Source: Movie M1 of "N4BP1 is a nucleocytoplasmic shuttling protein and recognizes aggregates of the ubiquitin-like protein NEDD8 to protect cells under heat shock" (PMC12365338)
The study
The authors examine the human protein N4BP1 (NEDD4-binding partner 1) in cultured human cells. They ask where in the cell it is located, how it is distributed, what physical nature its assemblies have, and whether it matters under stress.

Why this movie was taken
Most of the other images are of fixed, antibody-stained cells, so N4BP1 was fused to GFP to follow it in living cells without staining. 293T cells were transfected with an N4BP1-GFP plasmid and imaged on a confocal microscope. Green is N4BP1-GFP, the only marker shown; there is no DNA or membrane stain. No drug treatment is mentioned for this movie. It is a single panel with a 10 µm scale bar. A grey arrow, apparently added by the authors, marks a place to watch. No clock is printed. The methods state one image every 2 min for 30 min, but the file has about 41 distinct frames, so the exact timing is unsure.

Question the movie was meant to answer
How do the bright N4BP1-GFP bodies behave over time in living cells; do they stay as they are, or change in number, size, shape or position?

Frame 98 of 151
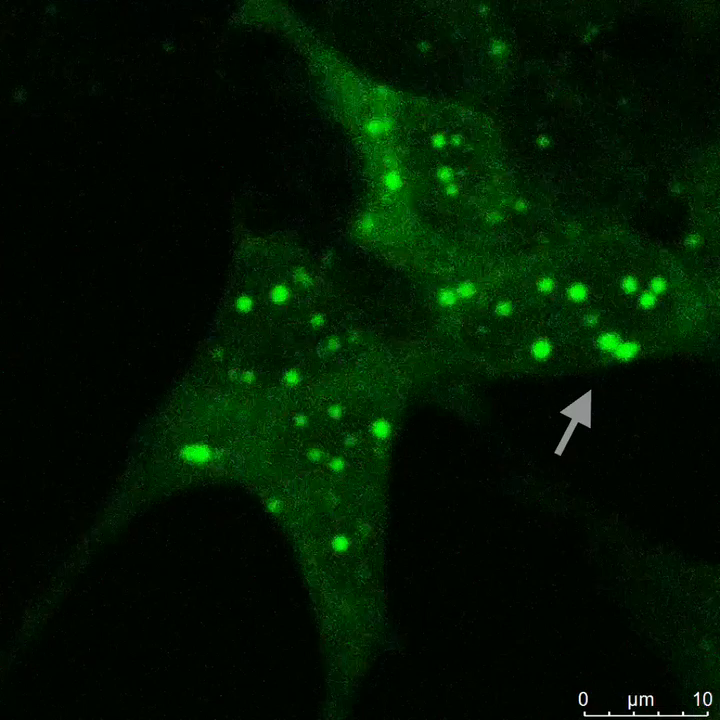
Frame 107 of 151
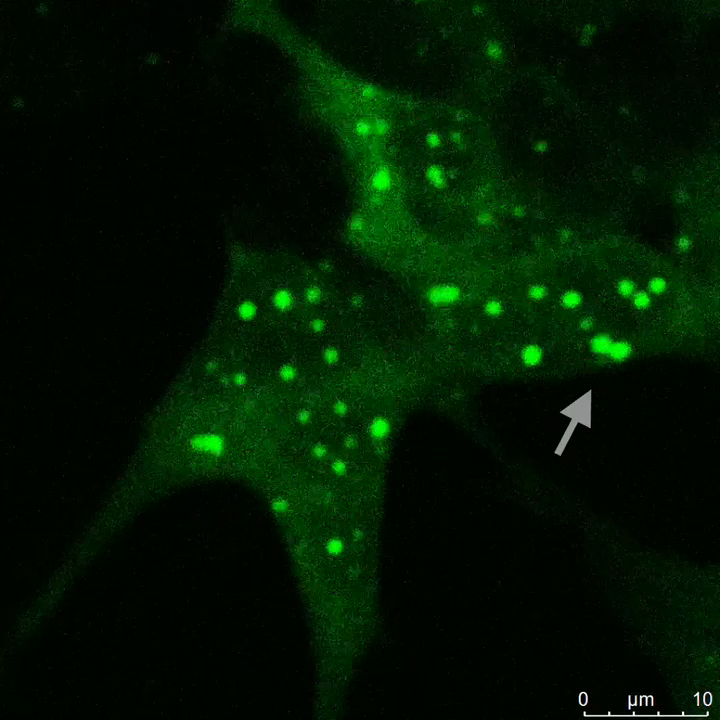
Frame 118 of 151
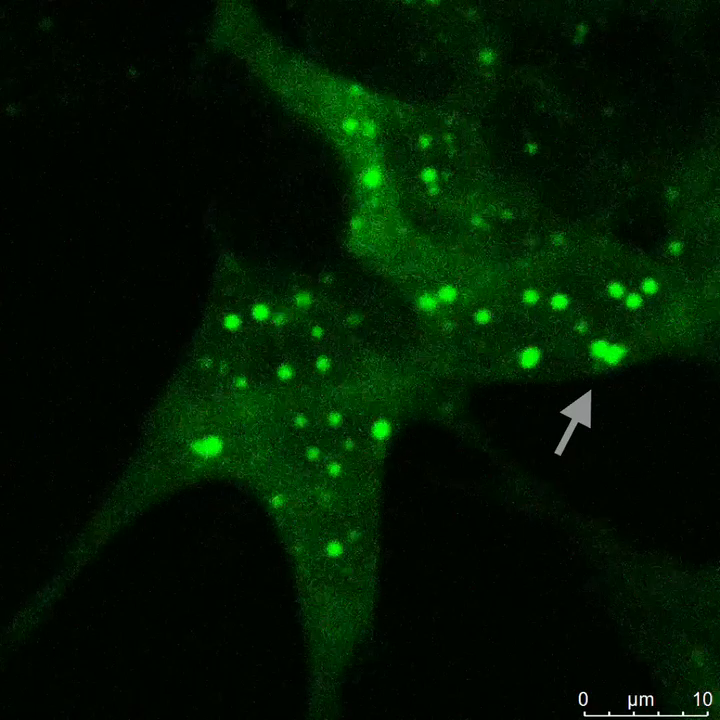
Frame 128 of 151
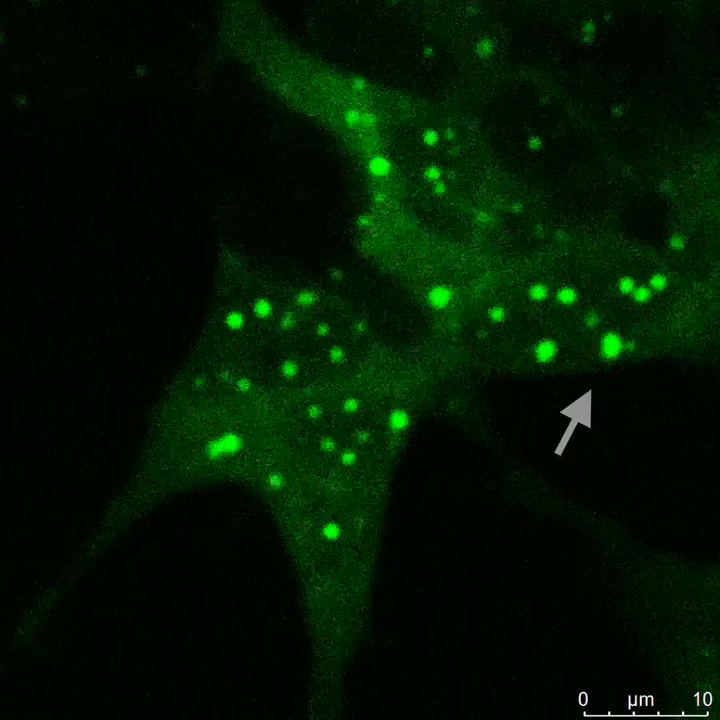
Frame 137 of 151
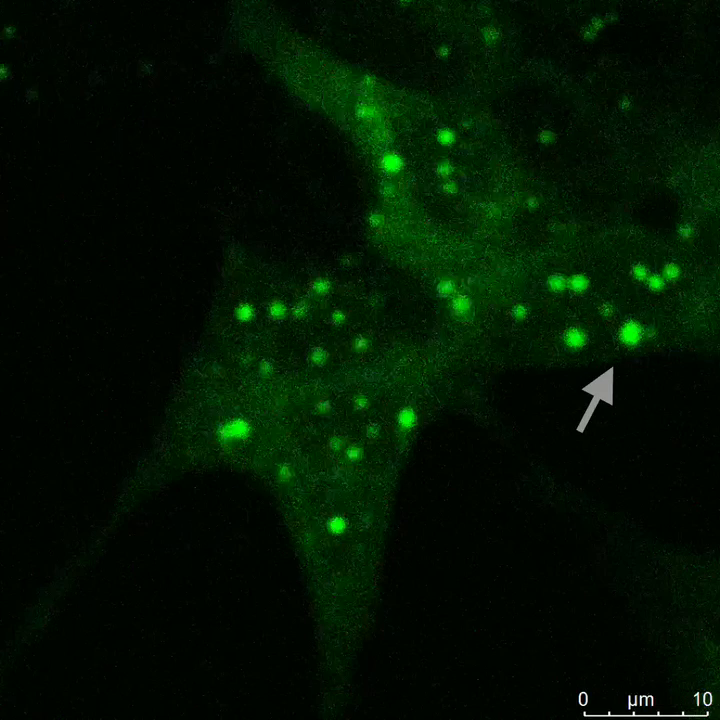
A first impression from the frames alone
A pair that looks like fuse-then-split may be a tethered dumbbell tumbling through the optical axis. Seen: the pair is two bodies at 98, a rod at 107, two bodies at 118, one round body at 128, and two again at 137 with about the same spacing. The earlier notes did not record that the line joining them turns: it slopes one way at 98-118 and the opposite way at 137, after passing through a single-body view. Inference: two bodies held at a fixed separation and turning end-on at 128 explain the preserved spacing, the single round outline, its smaller total area, and the reoriented axis, with no fusion or fission. The pair would then be adhesive but not coalescing. The alternative is two free bodies passing at different depths.

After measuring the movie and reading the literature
Two N4BP1 bodies overlap, probably not tethered
Two bright N4BP1 bodies look like two, then one, then two again, but their spacing wanders far more than that of a truly stuck two-lobed body in the next cell, so they are more likely loose bodies overlapping in one optical slice than a tethered pair turning end-on.

The test that would settle this, 3D tracking every few seconds, cannot be run: the movie is one optical plane with about 15 exposures 2 min apart. What follows concerns one pair in one cell.

N4BP1-GFP gathers into round bodies about a micrometre across. The paper calls them liquid, partly because small ones fuse. The first reader saw a second pair go two, rod, two, one, two, with its axis turned afterwards, and proposed two stuck bodies tumbling end-on.

The sequence is there: spacing 1.64, 1.22, 1.73, unresolved and 1.85 um, slope reversed, area and flux lowest at the one-body view.

The fixed distance is not. From the first exposure the two bodies start 3.2 um apart, nearly touch at frame 28, part with an almost dark gap, then close again. Leaving out the ambiguous last exposures, their spacing changes by 0.51 um rms per exposure, the largest of ten pairs (others 0.26-0.45). The margin is modest. A better comparison is a two-lobed body in the left cell: in 15 of 15 exposures its lobes stay 0.92-1.27 um apart while its axis turns. A stuck pair is therefore recognisable in this movie, and the claimed pair does not behave like it. A simple end-on tumble also returns to the same line, so the reoriented axis is not specific support (inference).

Against my reading: three chosen exposures agree within 0.21 um, as a bond formed after frame 88 could explain; and the lobed body shows that lasting two-lobed shapes exist here. How much light returns at frame 137 depends on the reference body. Identity across the last step is assumed.

Most likely, two independent bodies overlapped at different depths (0.55). Real merger followed by fission or a new arrival is the main rival (0.30): the arrowed pair also loses flux on becoming one, so the dip cannot decide. That pair stays single in its 2 remaining exposures. Tether or late adhesion together get about 0.15.

The paper does not discuss this pair; Fig 4E's inset follows the arrowed pair and skips the 26-min exposure. Adhesion without merger is known for FUS droplets in vitro. What remains is a caution: single-plane images 2 min apart cannot distinguish overlap from merger. The lobed left-cell body would be the better candidate for a non-merging pair.

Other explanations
1. Merger at 128, then fission or arrival of another body (about 0.30). For: two fusing equal spheres lose about 20% of central cross-section (inference), and the arrowed pair, called fusion by the authors, also loses flux (1.74 to 1.11 of D), so the dip does not exclude fusion. Relative to C the larger body at 137 (1.82) lies between single (1.38-1.51) and merged (2.28) values. Against: two bodies again after 2 min; no clear feeder body, only faint patches.
2. Rigid tether turning end-on, over the whole movie (about 0.02): a fixed length must be at least 3.2 um, placing one body about 2.7 um out of plane when they look 1.7 um apart, yet both stay similarly bright (inference). Bond formed only after frame 88 (about 0.05): survives, but needs tilting back and forth (1.64-1.22-1.73-0-1.85). A plain tumble through the viewing axis returns to the same line; the seen change of line (73 or 107 deg) needs an extra turn (inference).
3. Loose or flexible late adhesion (about 0.08). For: spacing under 1.9 um in the last five exposures, and a non-merging lobed body exists in the next cell. Against: at 1.73-1.85 um the bridge is half the peak or less (0.50, 0.39), no strand seen, whereas the stuck body stays at 0.92-1.27 um.

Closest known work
PMC12365338 (source, opened in passages): same movie; reports fusion of another pair, not separation or tethering.
PMC8811844 (opened in passages): nearest opened outside paper. FUS low-complexity droplets adhere with arrested coalescence. Same: adhesion without merger. Differs: in vitro, induced by cold, no rotating pair. What would be left as new is only the protein and living cell, and this pair does not demonstrate it.
Abstract openings only: PMC11788481 and PMC8924231 (arrested or slowed coalescence, simulations), PMC11920827 (proteasome condensates contact and release the nuclear periphery). No paper on tethered N4BP1 bodies found.

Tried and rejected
My first comparison (0.82 um rms versus neighbours) included the one-body view as spacing 0; replaced by exposures 1-13 (0.51 versus 0.26-0.45). Two- versus one-Gaussian fits at 128: 15.4 vs 16.5 residual, but single control bodies also improve (14.2 vs 14.4; 12.4 vs 12.8), so uninformative; one control fit diverged. Flux dip does not separate overlap from fusion, because the arrowed pair dips too. Flux recovery differs by reference: D 1.16 vs 1.35, C 3.21 vs 2.89, F 1.56 vs 2.16. Automatic listing of close pairs was not linked into tracks, so no movie-wide rate is claimed. First crop in a check missed the pair. PMC2171635 not openable; PMC8844231 opened by mistake, unrelated.

